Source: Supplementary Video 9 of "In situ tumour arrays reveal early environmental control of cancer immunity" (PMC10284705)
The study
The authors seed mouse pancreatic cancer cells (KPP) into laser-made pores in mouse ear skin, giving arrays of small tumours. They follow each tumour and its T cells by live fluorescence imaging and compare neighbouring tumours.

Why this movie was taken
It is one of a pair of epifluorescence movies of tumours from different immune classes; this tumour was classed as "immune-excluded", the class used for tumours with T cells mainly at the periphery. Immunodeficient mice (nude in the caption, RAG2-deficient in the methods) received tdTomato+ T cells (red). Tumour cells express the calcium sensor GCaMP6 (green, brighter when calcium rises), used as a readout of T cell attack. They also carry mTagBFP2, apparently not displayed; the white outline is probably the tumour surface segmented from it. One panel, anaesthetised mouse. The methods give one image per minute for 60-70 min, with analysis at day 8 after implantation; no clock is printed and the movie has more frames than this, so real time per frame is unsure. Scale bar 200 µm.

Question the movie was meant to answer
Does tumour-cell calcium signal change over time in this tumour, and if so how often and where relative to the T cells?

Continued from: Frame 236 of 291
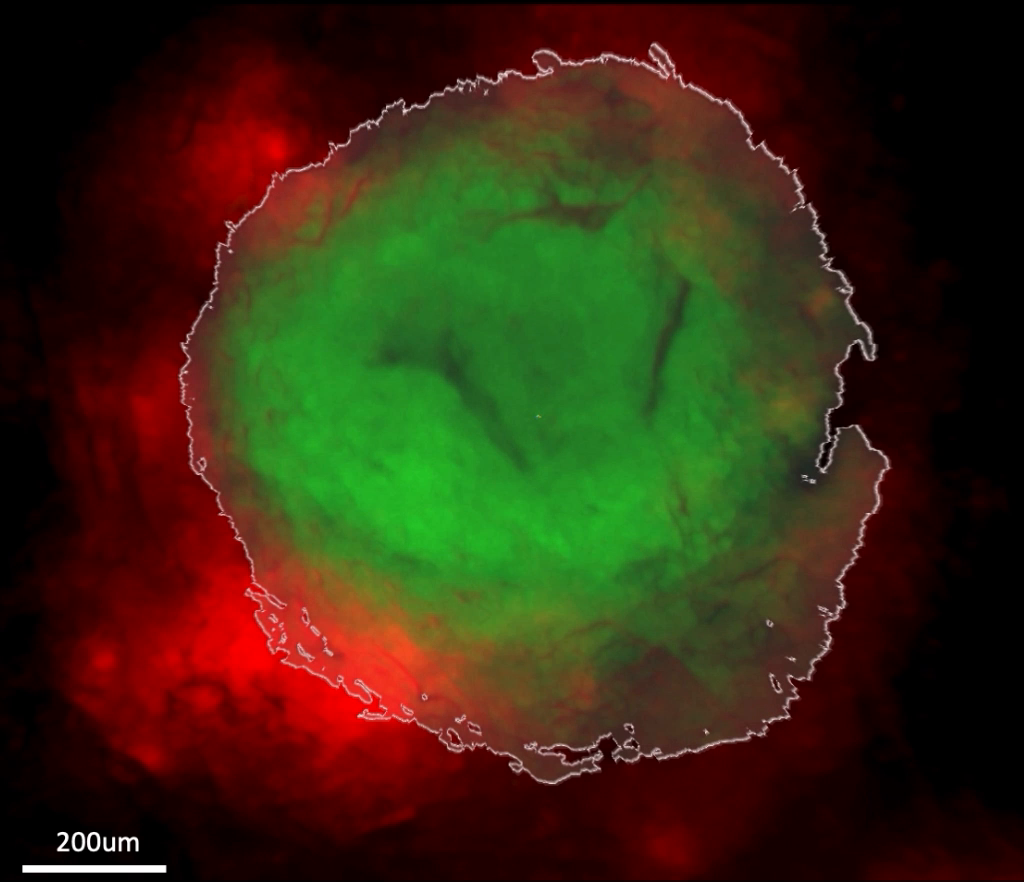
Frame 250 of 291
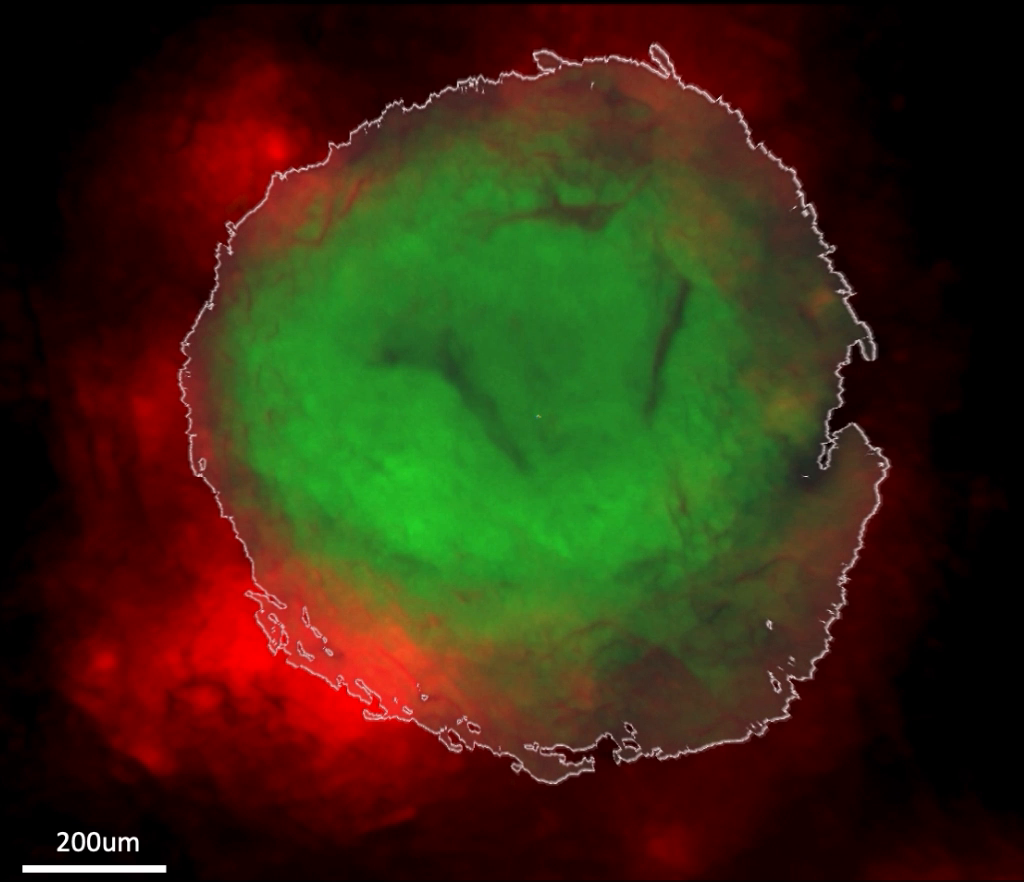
Most tumour cells stay at resting calcium, and the pulse near the upper T cell cluster at frames 230-235 fades without returning or spreading. At frames 244-250 a small GCaMP6 patch rises in the brightest part of the body, toward the T cell-rich flank, at the same place as part of the flare of frames 40-51. Texture elsewhere does not sharpen, so a weak calcium rise in those cells is more likely than refocusing. Its recurrence suggests a group that is intermittently excitable or repeatedly triggered, but it occupies a single camera image and is much weaker than before.

The tdTomato collar shows no visible advance, and the rim beside it shows no clear flash. Few events need not mean that killing is absent: in mouse liver tumours each cytotoxic T cell killed only about one to two tumour cells per day (PMC7681101), and melanoma cells usually survived single perforin hits and died after several (PMC8410835). The short period recorded could therefore catch only a handful of hits even where T cells are engaged, so the low event count alone cannot show that exclusion is what protects these cells.

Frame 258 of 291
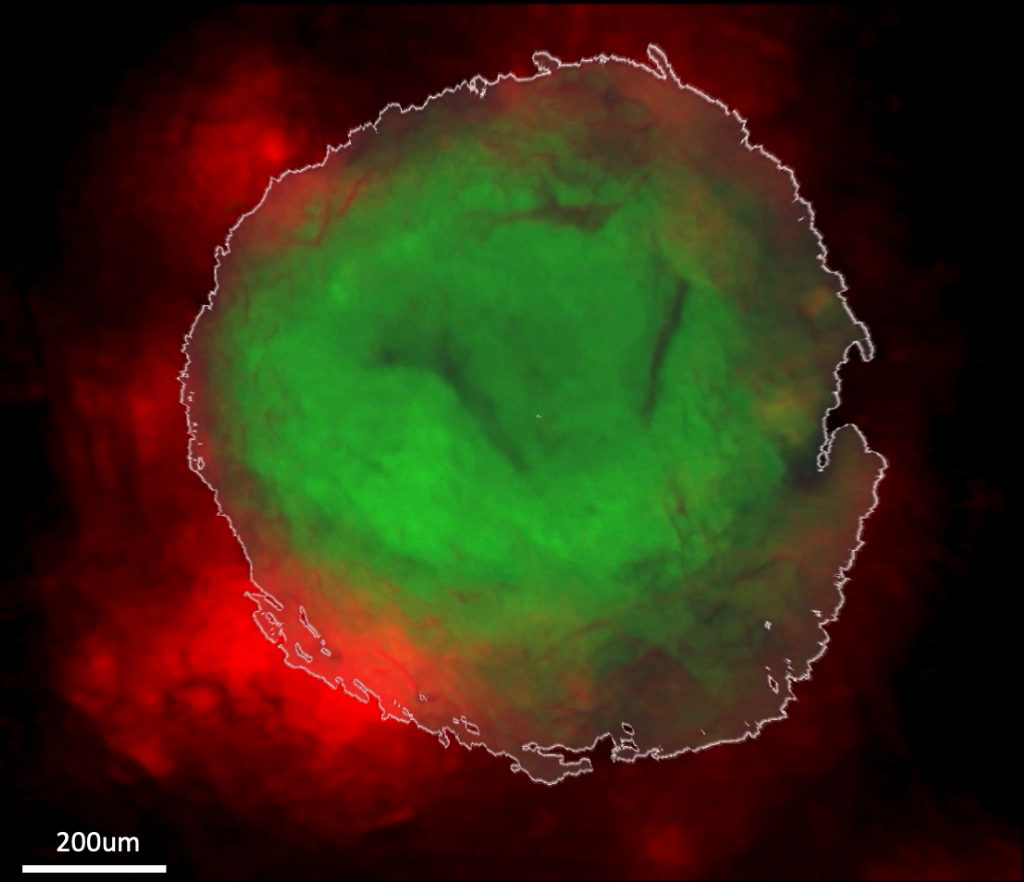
A single tumour cell or small group probably begins a calcium pulse at the end of this interval, between the central cleft and the upper T cell cluster. Its compact GCaMP6 focus is not distinct through frame 257 and stands out at frame 258, about 11% above its local background. The tissue moves by less than a micrometre at that step, and neighbouring texture keeps its sharpness, so refocusing is an unlikely cause; later frames will show whether the signal lasts.

The focus lies roughly 170 µm inside the outline, within about a cell's width of the one at frames 98-101. The same cell, or an immediate neighbour, has therefore probably fired twice. That would suit a locally excitable cell or repeated hits from a hidden T cell; no T cell is resolvable beside it. The focus of frames 230-235 is a different site nearby.

The weak patch seen at frames 244-250 in the bright body has returned to its surroundings. The tdTomato-rich areas, including the small patches inside the margin near the notch, hold their pattern, with no clear calcium flash beside them.

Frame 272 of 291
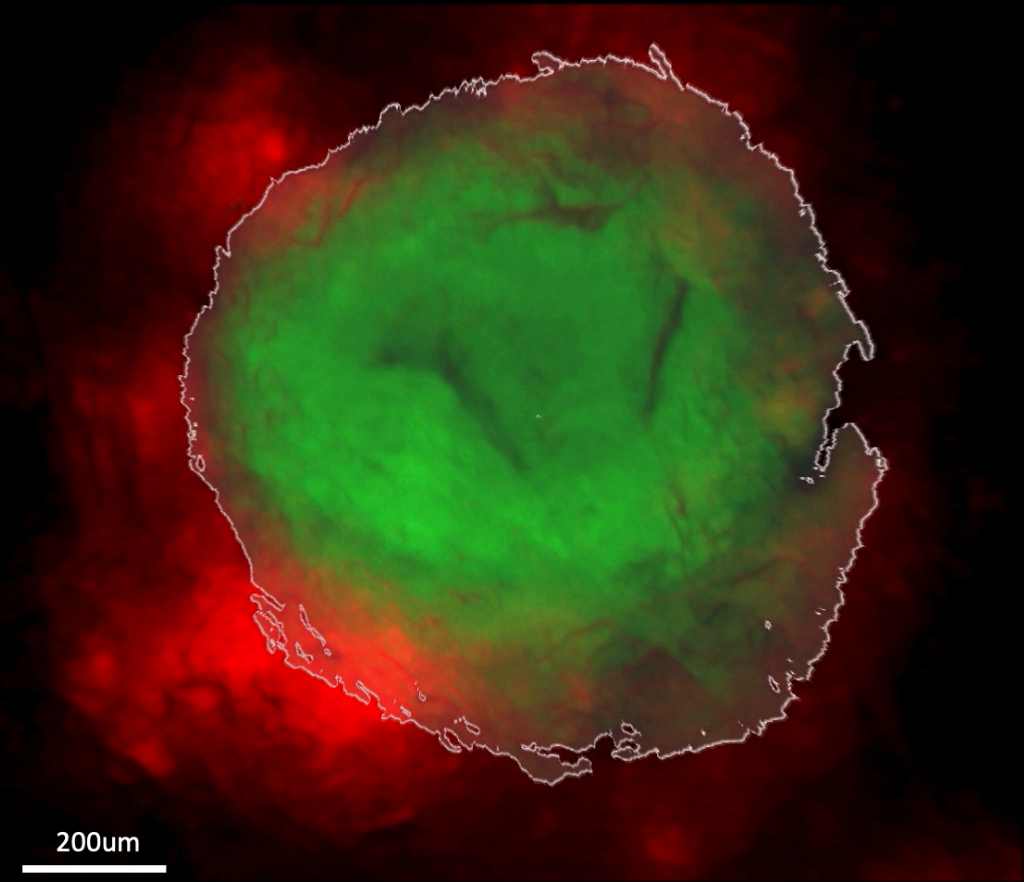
The tumour-cell focus that appeared at frame 258, between the central cleft and the upper T cell cluster, is clearing its calcium. Its GCaMP6 signal stays at full strength through frame 265, one camera image, and is about half as strong at frames 266-272. Nearby dark streaks remain in place as it fades, so calcium clearance is a better explanation than refocusing, and I now count this as a probable event. It covers only about two samples, which is too few to tell a single rise from several quick ones.

The signal does not spread to neighbouring cells and no dark gap is forming, which fits recovery from either a sublethal perforin hit or spontaneous store release. In melanoma cells about 90% of perforin-dependent calcium events were followed by survival (PMC8410835), so recovery would not rule out attack.

No T cell is resolvable there, and the main tdTomato collar neither advances nor has clear flashes beside it. The outline's small step near the notch at frame 266 comes without tissue change, so it is again probably segmentation.

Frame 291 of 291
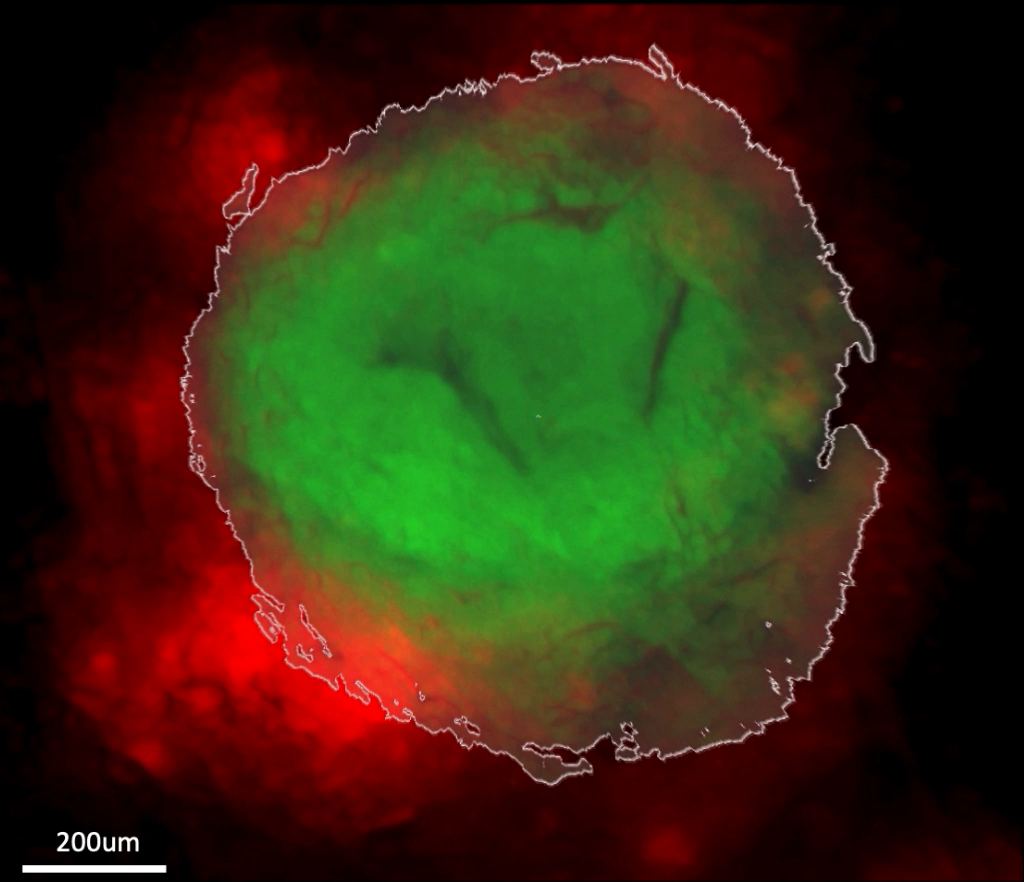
A group of tumour cells at the edge of the bright body facing the densest T cells raises its calcium sharply at frames 273-279. Their GCaMP6 signal forms an elongated focus about 45 µm long with a smaller one beside it, roughly 195 µm inside the outline; less than half the excess is left at frames 280-286, and it has almost gone at 287. Tumour cells between the cleft and the dark streak nearer the notch rise weakly at the same time, and a small focus appears at 287-291 close to the site of frames 230-235.

T cells inside the margin near the notch brighten one small spot by about a third between frames 265 and 291, perhaps a few cells crawling in or changing depth. Over the whole movie, tdTomato signal over the tumour's outer 200 µm has crept up in all sectors while the core has not changed, so slow accumulation at the margin is possible, without entry into the core.

Tumour calcium does change, but locally and sparsely. The flares at frames 40-51, 151-165 and 273-279 are the clearest. That fits little detectable attack in an excluded tumour, but neither spontaneous signalling nor hidden T cell hits can be ruled out.

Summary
Cytotoxic T cells normally attack by touching a tumour cell and releasing perforin, which lets in calcium that GCaMP6 can report. Here the transferred T cells stayed mainly in the surrounding skin, densest at one flank, with small groups inside the margin near the notch. Their tdTomato signal over the outer 200 µm of the tumour crept up by about 8-13%, while the core did not change; slow accumulation at the margin would explain this, though single cells could not be tracked. The 291 frames hold only about 41 distinct camera images, so each is shown for several frames. Most tumour cells held calcium steady. A cluster between the central cleft and the T cell-rich flank flared at frames 40-51. The strongest flare, about 17% above its local background and roughly 100 µm across, came in the bright body at frames 151-165, two camera images, with a remnant in the next. A third event appeared at the flank-facing edge of the bright body at frames 273-279. About a dozen weaker pulses were scattered between them, including frames 82-101, 98-101, 102-116, 133-147, 182-200, 230-243 and 258-272. All but the latest faded to about the surrounding level without a dark gap, which favours calcium clearance over cell rupture but does not prove survival.

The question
The movie answers this partly. Tumour calcium does change: three clear events and about a dozen weaker ones in 41 images, which is roughly 40 minutes if they are one minute apart. Most pulses lasted one to three images. By the same measure, foci were more than tenfold rarer per area than in the paper's immune-inflamed partner movie (Supplementary Video 8), although display scaling and brightness differ. Most events lay 100-300 µm inside the outline, where tdTomato is at or just above its core level. Several sat at the edge of the bright body facing the T cell-bearing skin (frames 18-24, 98-101, 102-116, 182-200, 212-215, 273-279), but GCaMP6 is also brightest on that side. No T cell was resolvable at any of them. The T cell-rich rim showed at most one faint rise (frames 201-215), and weak GCaMP6 signal there limits detection. The movie cannot show that T cells caused, or did not cause, these events.

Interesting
1. The frame 151 flare involved several joined foci, and a weaker patch about 120 µm away peaked as it faded. This could mean coupled tumour cells, a shared local trigger, or two independent events. I am confident of both rises, not their cause. Faster two-photon imaging with gap-junction or ATP-receptor blockers, in tumours with and without T cells, would test it.

2. Some sites fired twice, to within about a cell's width: frames 98-101 and 258-272, frames 18-24 and 212-215, and part of the frame 40 flare again at 244-250. These could be excitable cells or repeated sublethal hits; in melanoma, serial hits less than about 50 minutes apart add up to death (PMC8410835). I am fairly confident of the places, not that the same cell responded. Single-cell tracking with perforin-deficient or antigen-mismatched T cells would help.

3. Several pulses lasted more than one image, longer than the 30 s median of perforin events in melanoma cells (PMC8410835). In mouse liver tumours, T cells triggered calcium rises longer than 30 s about 40 minutes before caspase activation (PMC7681101), so duration alone does not separate attack from spontaneous signalling. Confidence is moderate, because the real image interval is uncertain. Sampling every few seconds with a death reporter, followed for several hours, could separate them.

